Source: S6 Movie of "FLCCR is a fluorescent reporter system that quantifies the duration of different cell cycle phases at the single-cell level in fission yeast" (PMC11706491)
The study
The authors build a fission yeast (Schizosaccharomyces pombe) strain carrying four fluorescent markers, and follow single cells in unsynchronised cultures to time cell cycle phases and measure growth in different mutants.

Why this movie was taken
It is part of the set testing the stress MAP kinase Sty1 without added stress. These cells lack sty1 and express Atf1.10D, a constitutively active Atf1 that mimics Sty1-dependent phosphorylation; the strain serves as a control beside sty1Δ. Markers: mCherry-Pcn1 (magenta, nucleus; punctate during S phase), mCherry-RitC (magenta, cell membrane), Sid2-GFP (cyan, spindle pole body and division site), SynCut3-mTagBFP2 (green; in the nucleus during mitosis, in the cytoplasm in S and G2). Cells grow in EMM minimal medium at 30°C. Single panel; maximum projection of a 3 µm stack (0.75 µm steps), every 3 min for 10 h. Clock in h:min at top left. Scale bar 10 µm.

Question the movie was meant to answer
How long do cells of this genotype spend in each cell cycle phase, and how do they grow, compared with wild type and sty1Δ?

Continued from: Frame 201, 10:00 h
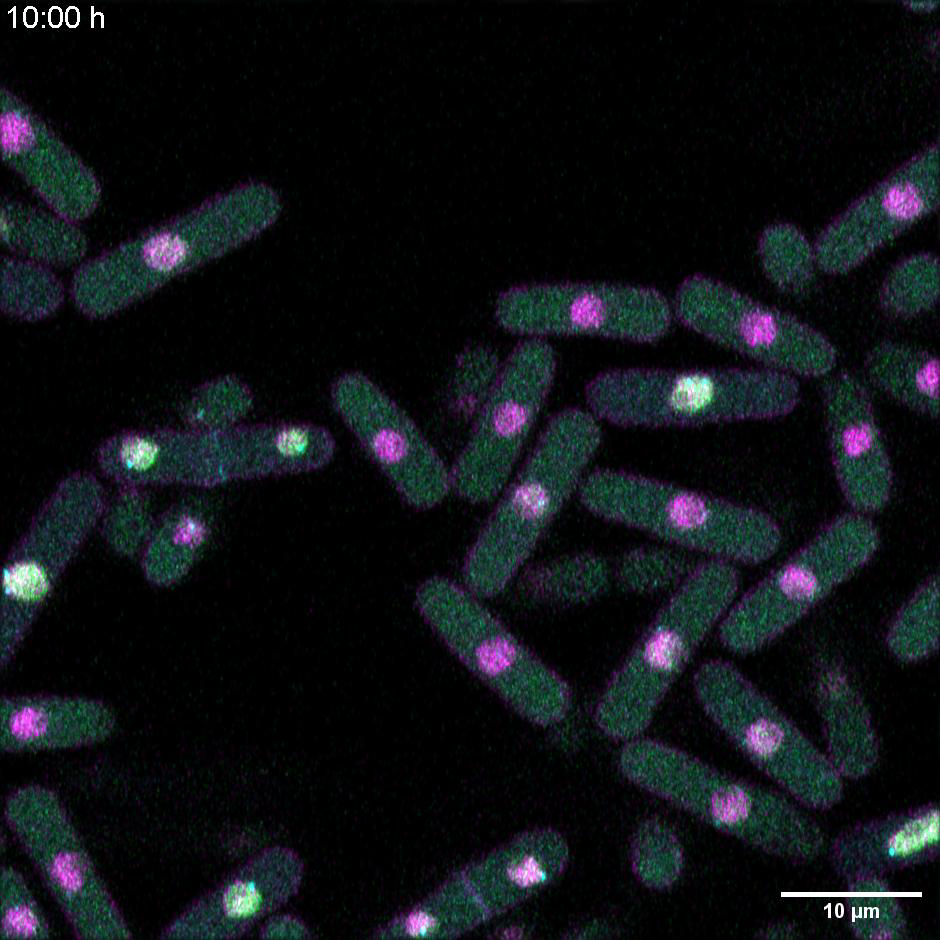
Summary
Fission yeast cells elongate through G2, switch on CDK to enter mitosis, then use the septation network to divide. CDK activity is inferred here from nuclear SynCut3, whose import requires CDK phosphorylation (PMC8248981). Unsynchronised mitoses recurred from 00:06 to 10:00, with several overlapping between 06:18 and 08:33. Entry had two steps: SynCut3 crept into the nucleus over about 6–39 minutes, then emptied from the cytoplasm within a few minutes, and the nucleus stretched 3–9 minutes after that. Anaphase B moved the nuclei to about 10–11 µm apart in large cells (08:24–08:33).

Sid2 left prominence at the pole bodies for the division site while nuclei still held SynCut3, and stayed there about 12–18 minutes. A RitC-lined membrane remained, and sisters separated mostly 36–42 minutes after nuclear parting, up to about 45. Pcn1 became clumped before separation (04:36), suggesting overlap of S phase with septation. It later smoothed as daughters grew from about 10–12 µm in G2. Active Atf1 without Sty1 therefore supports repeated growth and division.

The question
The movie answers partly. SynCut3 stayed nuclear for about 30–50 minutes (05:54–06:42 is a clear case), and nuclear parting to separation took about 36–45 minutes (00:15–01:00, 07:54–08:30, 08:27–09:06). From separation to the next mitotic entry took about 105 minutes in one cell and 160–190 in two sisters, which divided again about 3.5 and 4 hours after birth. Unobstructed cells gained mostly 4–5 µm in 75 minutes. Cells committed at about 15–20 µm and divided at 16–21 µm (mean about 18, 14 cells). In the companion movies, measured the same way, wild type divided at 14–20 µm (mean about 17, 13 cells) and sty1Δ at 17–26 µm (mean about 22, 9 cells). Parting to separation was also similar there, about 33–36 minutes in three wild-type and two sty1Δ cells. Active Atf1 thus appears to bring division size most of the way back toward wild type, but these are single movies with few cells. S phase cannot be timed reliably because Pcn1 patches were hard to score, and tilting or field edges interrupted many lineages, leaving G2 poorly sampled.

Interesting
1. The run-up to mitosis varied far more than what followed. One cell built up nuclear SynCut3 for about 33 minutes (07:06–07:39), and others for 24–39, while several needed only 6–9; yet all stretched their nuclei 3–9 minutes after import was complete. Variable CDK activation before the switch explains this better than slow spindle assembly. I am fairly confident of the pattern (28 entries), less of its cause. Spindle markers and a nuclear CDK sensor, compared with wild type and sty1Δ, would test it.

2. Sid2 reached the cell middle before SynCut3 left the nuclei (08:33, 10:00). In wild type, Sid2 moves there early in anaphase B, and CDK inactivation is needed for timely septation (PMC5993333). SynCut3 return may therefore simply lag the fall in CDK activity, although septation signalling at intermediate CDK activity remains possible. The order is fairly certain; its meaning is not. A faster CDK sensor alongside Sid2, with graded CDK inhibition, could separate these.

3. At 10:00 several undivided cells had modestly raised nuclear SynCut3 while the cytoplasm stayed bright. The nuclear SynCut3 signal itself had risen, to about 1.4–1.8 times its value half an hour earlier in four cells, with Pcn1 steady, so this is not Pcn1 dimming. Similar plateaus came before the switch in earlier cells (05:51–06:30). They fit a graded CDK rise, as reported with sensors in wild type (PMC12310531). My confidence is moderate, because these cells' entry lies beyond the end of the movie. Following flat cells for longer would tell.

